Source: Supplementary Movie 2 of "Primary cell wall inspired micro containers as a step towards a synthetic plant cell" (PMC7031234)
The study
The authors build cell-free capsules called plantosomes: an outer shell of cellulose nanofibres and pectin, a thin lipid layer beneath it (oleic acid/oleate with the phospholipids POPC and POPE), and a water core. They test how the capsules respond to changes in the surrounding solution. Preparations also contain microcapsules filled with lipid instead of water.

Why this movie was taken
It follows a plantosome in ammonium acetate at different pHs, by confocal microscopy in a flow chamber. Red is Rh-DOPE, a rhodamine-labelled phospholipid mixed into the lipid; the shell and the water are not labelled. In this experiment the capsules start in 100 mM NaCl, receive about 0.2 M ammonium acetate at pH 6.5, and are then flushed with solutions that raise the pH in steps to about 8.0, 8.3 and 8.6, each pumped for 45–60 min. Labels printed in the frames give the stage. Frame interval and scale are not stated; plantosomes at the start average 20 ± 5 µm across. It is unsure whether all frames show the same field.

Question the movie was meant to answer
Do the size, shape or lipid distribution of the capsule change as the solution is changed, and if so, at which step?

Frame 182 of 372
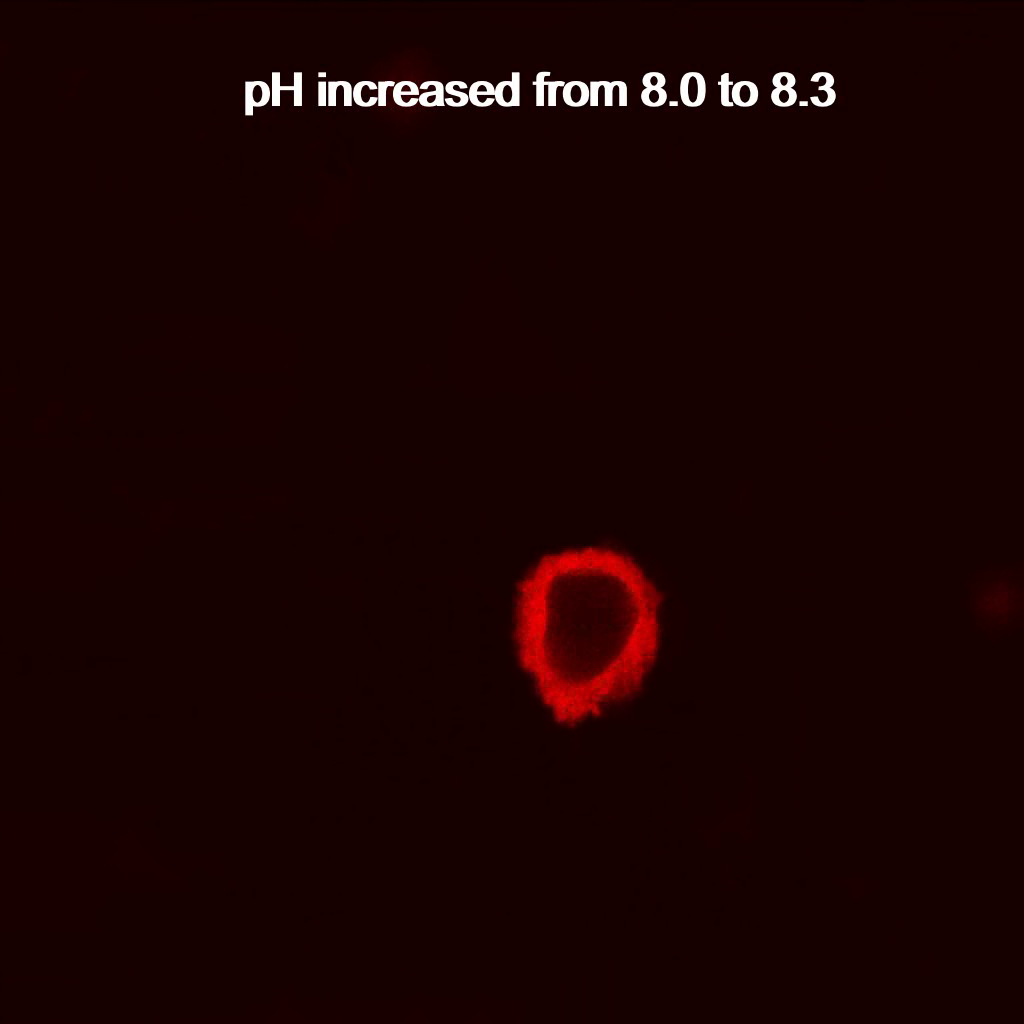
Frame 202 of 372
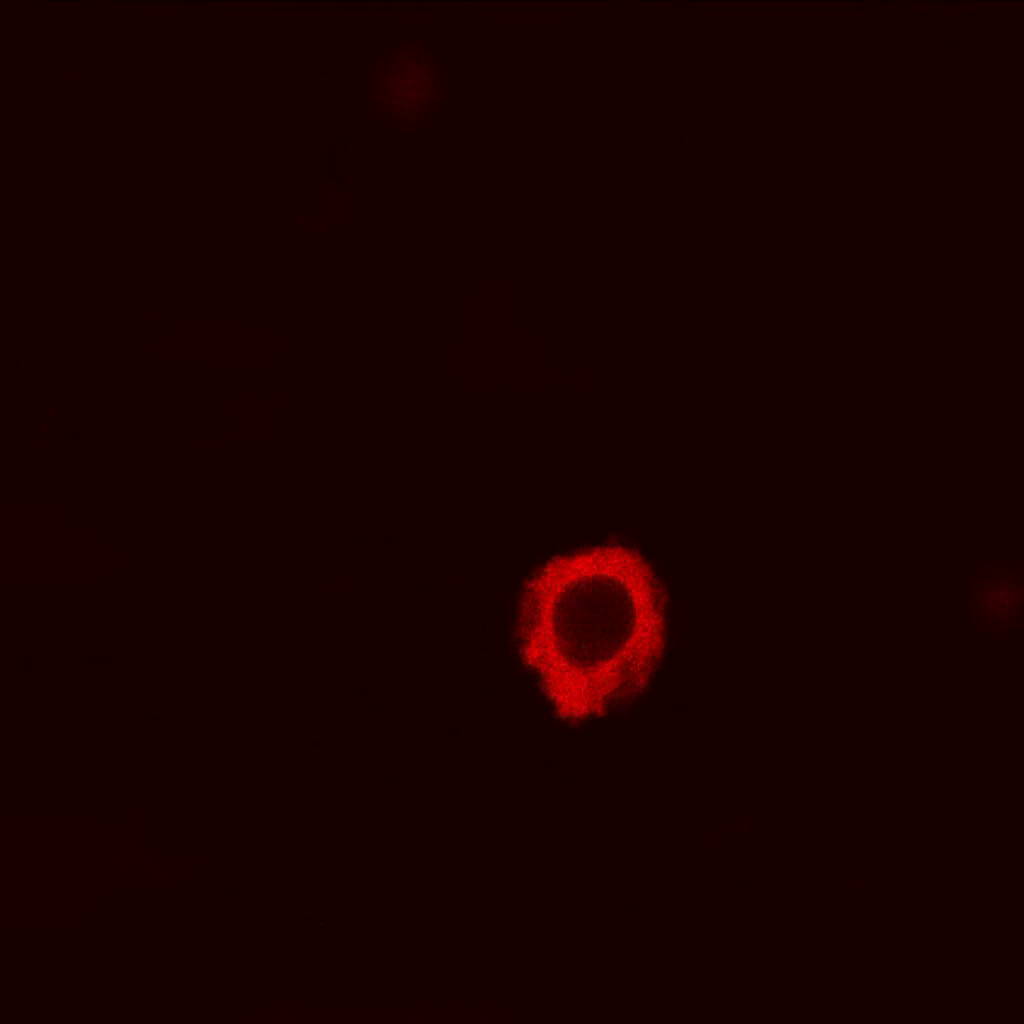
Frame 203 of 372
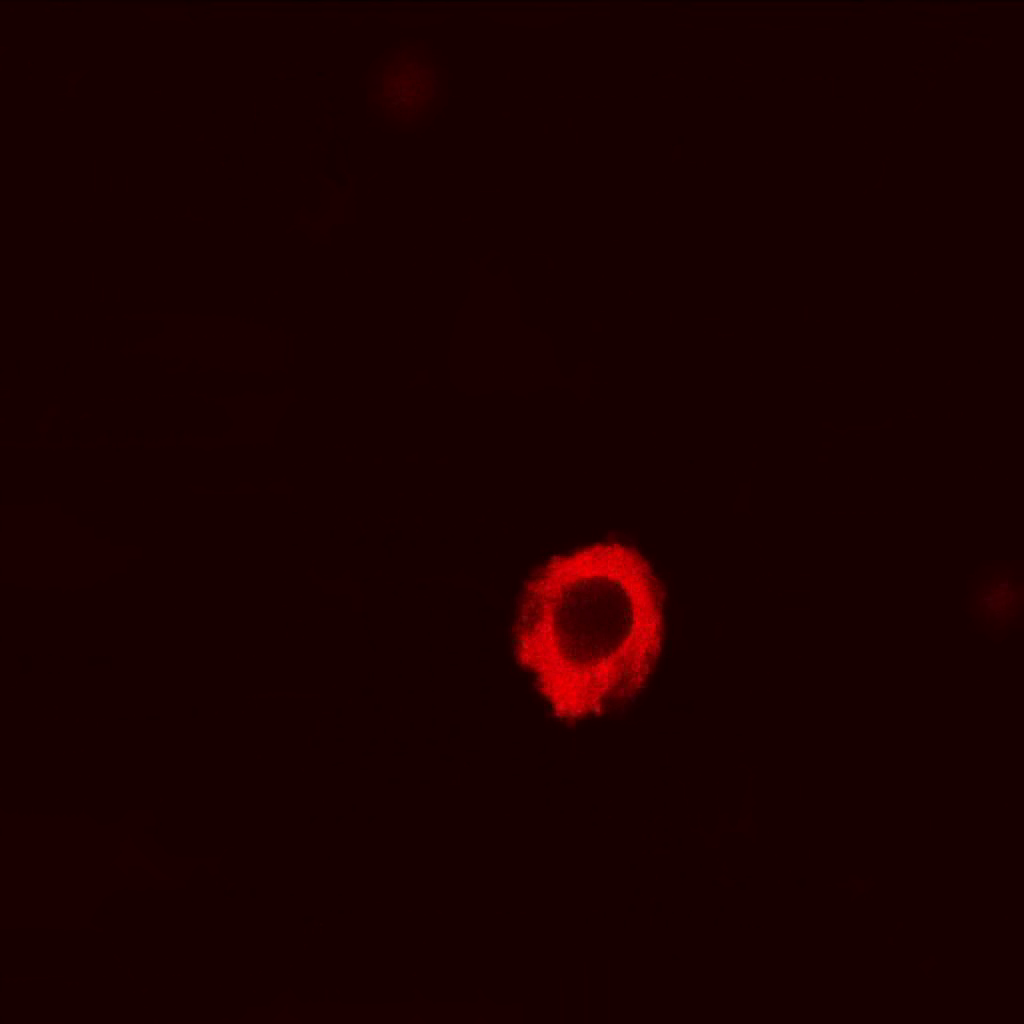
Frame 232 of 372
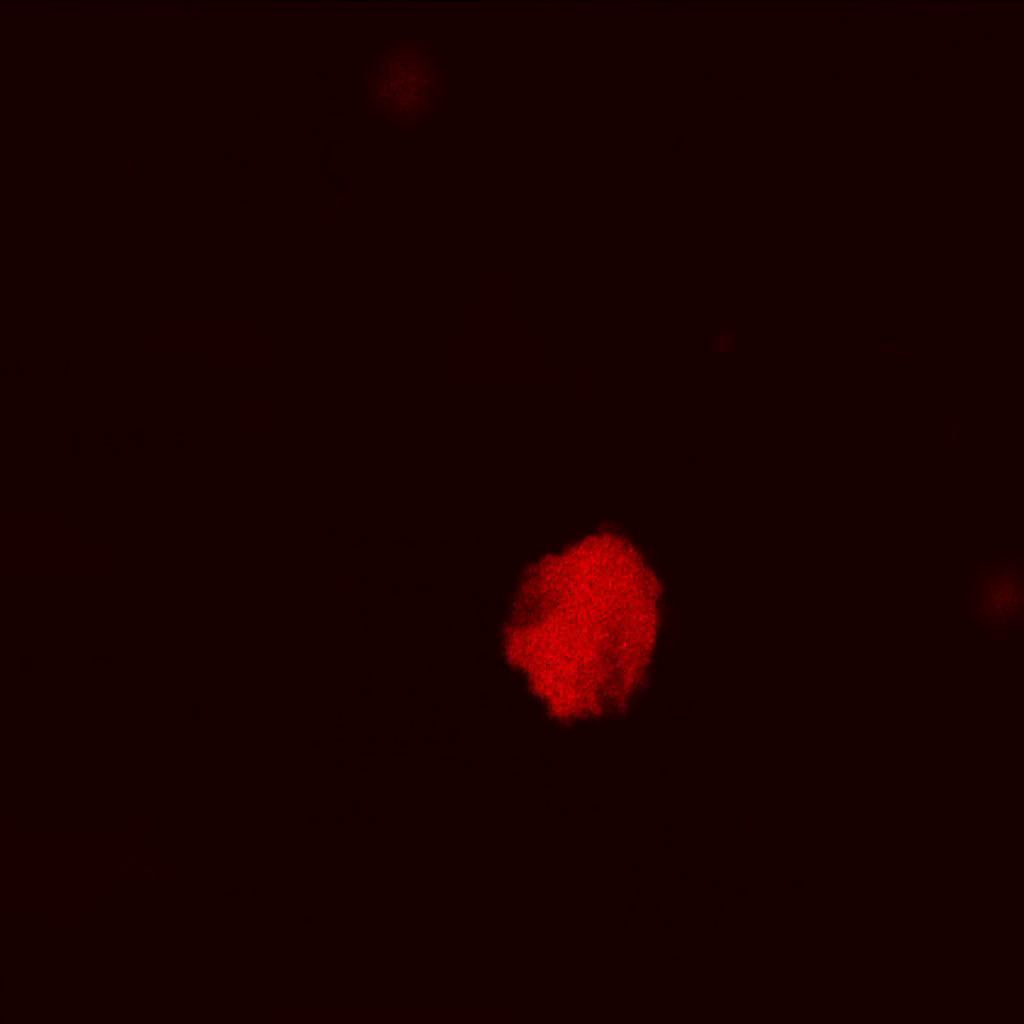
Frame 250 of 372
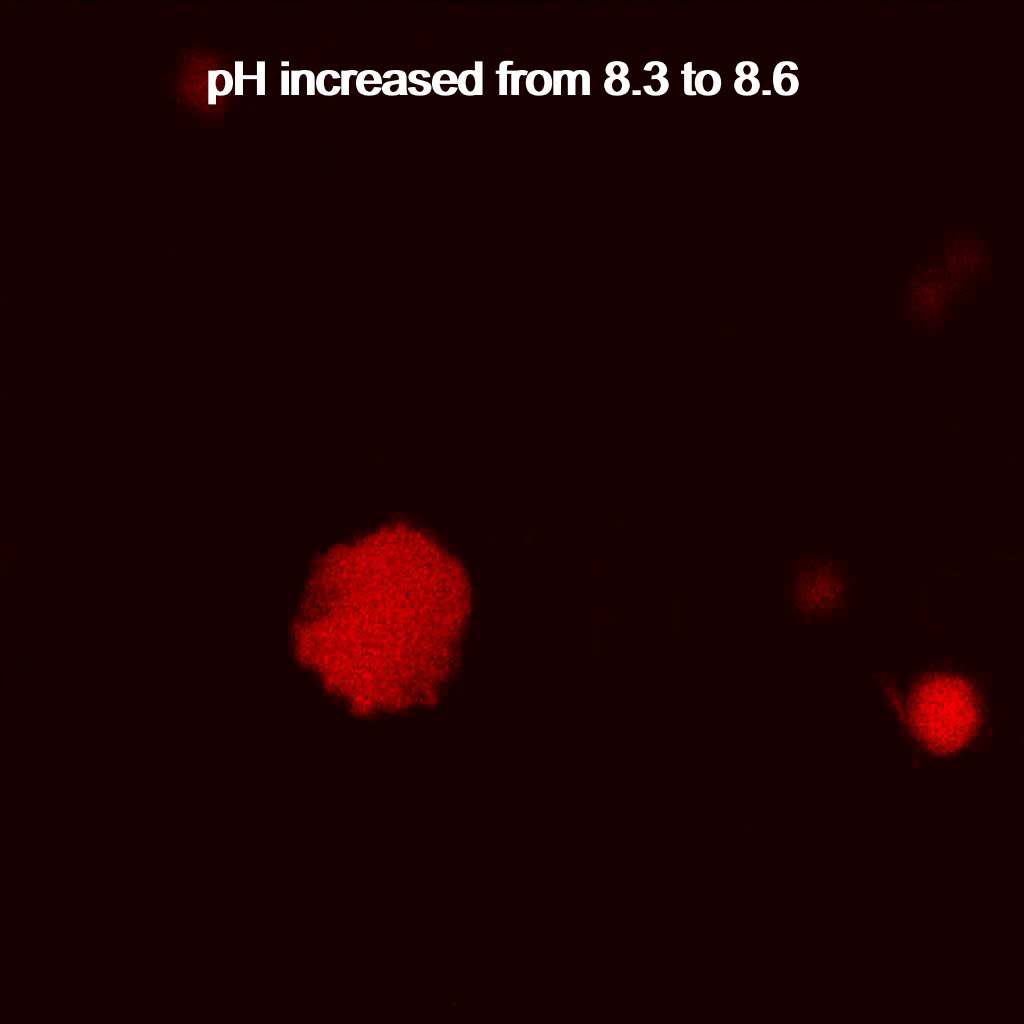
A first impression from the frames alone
The clear water core rounds up, shrinks and closes while the outer outline does not shrink. Seen: the core loses its straight flank, becomes nearly circular with a sharp edge by about 202, then closes from one side by about 232. The outline holds and then grows slightly. Known: part-ionised oleic acid with phospholipid can form hydrated bilayers and vesicles. Inference: a fluid lipid-water interface has come free of the stiff shell, and a water-swollen lipid phase or packed vesicles replaces the free water. A thin rim probably lacks enough lipid to fill the space undiluted, so absorption of core water fits better than simple expulsion. A water-filled capsule would then turn into a lipid-phase-filled one with no lipid added from outside. Lipid entering from above or below the plane is not excluded.

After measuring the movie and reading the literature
Swelling lipid closes one capsule's water core
In the one capsule filmed through the step from pH 8.0 to 8.3, the clear watery centre rounds off and closes from one side in the imaged plane while the outline does not shrink, which fits the lipid layer soaking up water; the paper already reports that the interior fills with lipid vesicles at this step.

The decisive tests are missing: this step has no z-stack, core dye, shell stain or phase measurement, and only one capsule was filmed through it. What follows holds for that capsule, in one plane.

After the pH 8.0 step the capsule is small and crumpled, with a thick lipid band around an angular dark core. At pH 8.3 the core disappears. Its area falls from 7,233 px at frame 182 to 751 at 222, and none is detected by 225. The outline does not shrink: 20,488 px at 182 and 21,943 at 232. The core rounds up, axis ratio 0.77 rising to 0.98 by 208, and closes mainly from below. Recording steps at 182, 203 and 233 are real, but shrinkage continues through 203.

The core stays dark behind an edge of roughly constant width until it is small. This looks like a boundary moving inward more than vesicles spreading evenly, although vesicles packed behind the edge would look the same. During 203-231 the lipid band dims to 0.85 while two neighbours brighten by 7-11%. A sphere model with conserved label predicts 0.82-0.86, or 0.81-0.87 if core height varies. Water uptake by the lipid zone therefore fits better than expulsion past undiluted lipid. The earlier dimming over 183-202 cannot be used, because neighbours dimmed as much. The thin-rim argument is overstated: on the sphere model lipid already fills about 80% of the capsule.

Three findings go against a wider claim. The core drifts sideways as it closes and a lobe appears abruptly at 203, so vertical rearrangement remains possible. A dim centre is present again late in the pH 8.6 stage, although the plane at 287 is evenly filled. And a small hollow ring in the late field still has a darker centre at the end, so not every hollow capsule visibly fills; it was not seen at pH 8.3.

The paper reports the main result: the interior filled with vesicles between pH 8.0 and 8.3, with water uptake through oleate and vesicle formation. Fig. 5c,d and Supplementary Fig. 8c,d show the two states. Fig. 5i,j shows another plantosome hollow at 6.5 and filled at 8.6. Supplementary Fig. 7 shows vesicles from free lipid at pH 8.6 only. What remains is the route of closure, n = 1. The other movies cannot test it, and six searches found nothing closer. Interest is low.

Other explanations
1. Core or lipid moves vertically out of the imaged plane (about 25%). For: the core drifts about 30 px up-right as it closes from one side; a lobe brightens abruptly at 203; a dimmer centre is present late at pH 8.6 (57 against 124 at frame 344). Against: at 287 the plane is evenly filled, darkest interior spot 0.83 of the median; the late dim centre is diffuse.
2. Expulsion of core water with undiluted lipid (about 5%). Against: band dims x0.85 over 203-231 while neighbours do not, and the outline does not shrink. Partial expulsion alongside uptake is not excluded.
3. Lipid imported from outside (under 5%). Summed in-plane signal rises 12% over 203-231; neighbours rise 7-11% too and lipid area grows, so import is not required. No lipid was added.
4. Vesicles spreading evenly through the core. Against: the core stays dark until small. Vesicles packed behind the edge remain possible and are the paper's reading.
5. Splice, gain or focus. Real at 182, 203 and 233, but core shrinkage is continuous through 203.

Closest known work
Nearest: PMC7031234 (source, opened). Same capsule, step, filled end state and water-uptake/vesicle explanation. Left as new: only the route (rounding, sharp one-sided edge) and the single-segment dimming estimate, n = 1. PMC12077510 (opened, passages only): same type of capsule with dextran-loaded water core; the passages show release after lipid removal, not core closure with rising pH. Not opened, abstract openings only: PMC6189964 and PMC13014223 (double-emulsion dewetting; the core separates from oil rather than closing), PMC9056790 (pH-responsive oleic-acid giant vesicles without a wall).

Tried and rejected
Splice or gain as cause of closure: steps measured, shrinkage runs through 203. Dilution claim for 183-202: withdrawn, neighbours dim equally. Combined x0.79 dilution over both segments: withdrawn for the same reason. Bleaching as cause of the 203-231 dimming: band flat earlier, neighbours brighten. Gradual core filling: core stays dark; the blurred-disc model ignores out-of-plane light. Looking for a second capsule in the same movie: a small ring stays hollow at pH 8.6, so no general claim. Other movies: Movie 1 lipid-filled capsules with NaOH, Movie 3 already expanded, Movie 4 Mg2+. Six searches gave no closer case.

